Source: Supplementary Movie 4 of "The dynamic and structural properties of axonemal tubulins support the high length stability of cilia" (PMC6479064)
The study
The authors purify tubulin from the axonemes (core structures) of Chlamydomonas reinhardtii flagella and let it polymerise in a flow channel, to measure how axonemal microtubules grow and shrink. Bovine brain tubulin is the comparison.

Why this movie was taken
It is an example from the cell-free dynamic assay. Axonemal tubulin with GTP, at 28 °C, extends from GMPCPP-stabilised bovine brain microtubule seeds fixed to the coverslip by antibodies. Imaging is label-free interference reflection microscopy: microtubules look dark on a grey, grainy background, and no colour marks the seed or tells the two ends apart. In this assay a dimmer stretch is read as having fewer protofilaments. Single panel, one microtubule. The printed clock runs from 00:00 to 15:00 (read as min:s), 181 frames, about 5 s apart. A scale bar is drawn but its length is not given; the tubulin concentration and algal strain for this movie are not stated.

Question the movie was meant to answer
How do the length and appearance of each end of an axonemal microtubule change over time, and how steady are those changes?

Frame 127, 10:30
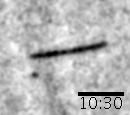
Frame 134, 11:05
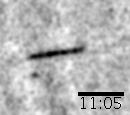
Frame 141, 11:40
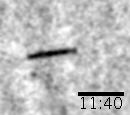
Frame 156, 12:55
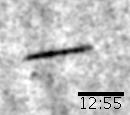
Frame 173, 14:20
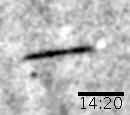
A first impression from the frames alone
Regrowth burst after rescue, several times faster than this end's usual growth. Seen: after resting at 11:10-11:40, the right tip advances by just over a quarter of a scale bar between 11:45 and 12:15. My notes put this at six to seven times its earlier average and more than twice its fastest earlier 30 s. It then stops and returns to slow growth, while the left tip gains little. Known: growth rate at fixed tubulin concentration depends on tip structure as well as subunit supply. Inference: the stub kept a structure that briefly favoured addition, such as surviving protofilaments, exposed lateral sites or a locally different lattice. The dim stub darkened during the burst. The other reading is that a surviving thin or raised extension became visible as it settled or filled in, so some of the burst may not be new addition.

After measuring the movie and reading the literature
Fast regrowth after a microtubule collapse: already published
After one flagellar-tubulin microtubule suddenly shortened, its stub rested for about half a minute, then lengthened about six times faster than usual for half a minute; this is real, but it is exactly the event the source paper shows this movie to illustrate.

Microtubules grow slowly, collapse, and sometimes recover. In this movie the right-hand end collapses by about 2 µm, rests as a stub from 11:10 to 11:40, then regrows. The first reader noticed that regrowth began as a burst. That is correct for this one event. With the printed bar taken as 3 µm, as in the paper's figure, the tip advances about 0.8 µm in frames 142-148, at 1.45 +/- 0.13 µm/min. The same end grew at 0.22 µm/min before the collapse and 0.215 after the burst. The six-to-seven-fold ratio holds. 'More than twice its fastest earlier 30 s' does not: the ratio is about 1.6. The burst is present at every edge threshold, though slower, 1.1, at strict ones. The other end and the seed are steady, so drift and focus do not explain it.

Is it typical? Not on this evidence. Two other axonemal movies contain a catastrophe, and neither shows a sustained burst afterwards (Movies 6 and 8): 1 of 3. A bovine rescue regrew at its ordinary speed, 0.25-0.41 µm/min at first against 0.23 before, but that is one microtubule. Fast phases of 2-3 µm/min do occur without a collapse in axonemal Movies 3 and 5.

The likeliest cause is that the collapse left an incomplete end which filled in rapidly. This is inferred. What is seen is that the stub end was dimmer than the shaft and darkened as it grew. What speaks against it is that no dark trace lies beyond the stub, and that Movie 6, where a dim remnant plainly survives, fills in without a burst. The space ahead of this stub is slightly bright. In interference reflection, bright can mean raised off the glass, and bright spots precede bursts in Movies 3 and 5, so some of the advance may be existing polymer settling. A fixed bright background patch and its persistence after the burst weaken that. Label-free images cannot decide.

None of this is unreported. The movie's title is 'Fast growth phase after catastrophe event'. Fig. 4e is this event's kymograph with an arrow on the regrowth. The text attributes it to incomplete tips acting as templates, the Discussion calls it fast recovery from catastrophe, and Fig. 5 draws surviving protofilaments. A reviewer even raised out-of-plane bending. What I add is a speed, and the counts above. The finding is real and already in the source paper; it deserves a low score.

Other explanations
1. A pre-existing raised sheet settled, so the advance is appearance rather than addition (about 25% as main cause). For: IRM contrast falls and can reverse with height; the patch 4-6 px ahead of the tip is bright (-4 to -17 at rest; -18 to -35 in 142-165, except +17 and -30 in 147-152) versus +7 to +31 in frames 1-15 and 105-131; bright spots sit ahead of the tip before bursts in Movies 3 and 5. Against: a fixed bright patch lies at 32-42 px even in frames 1-15 (-15 to -21); the bright patch persists long after the burst (-25 to -40 in 166-175); the advance took several frames. Not excluded.
2. Ordinary fluctuation of growth (about 15%). Against: the fastest 30 s of this trace. For: this end reached 0.90 µm/min earlier, and 2 of 2 other axonemal catastrophes gave no burst, so the link to catastrophe may be chance.
3. End-to-end joining or oligomer addition (about 3%): no approaching fragment seen.
4. Focus, drift, splice or threshold artefact (about 2%): seed contrast and left end steady, no repeated frames, burst present at every threshold.

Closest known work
PMC6479064 (source, opened): same movie, same event, same explanation. Left over: only a speed for the burst and the counts from its other movies.
PMC9064298 (opened, passages): IRM of bovine brain microtubules; growth fluctuates more in GTP than GMPCPP, tips show transient tapers. Same method and variable growth; explained by GDP-tubulin poisoning the end, not post-catastrophe bursts.
PMC3260198 (opened, passages): GMPCPP-containing islands promote rescue; median wait to regrowth 6 s from islands, 27 s from GMPCPP seeds. Same: a wait before regrowth (about 30 s here). Differs: engineered islands; no regrowth burst in the passages read.
PMC12170345 (abstract only): ciliary tip proteins give slow, processive growth; no post-catastrophe burst in the abstract.

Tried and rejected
The first axis fit was tilted by a bad mask, so tip positions in a check were discarded and refitted in a check. Early bovine traces missed the filaments (a check was a syntax error) and were redone; trace C there crosses the printed clock and is unusable for speed, and trace B, which shrank back to about its starting length, showed no regrowth. A dark precursor beyond the stub was sought and not found, while the same measure reads 125-156 where polymer is present, and a dim remnant is visible in Movie 6. Left-end burst, repeated frames and focus shift were tested and rejected. The 70% threshold's earlier 'maximum' is a dropout. Literature searches on tip structure, rescue, lagging protofilaments, IRM regrowth and axonemal tubulin gave nothing closer than the source.

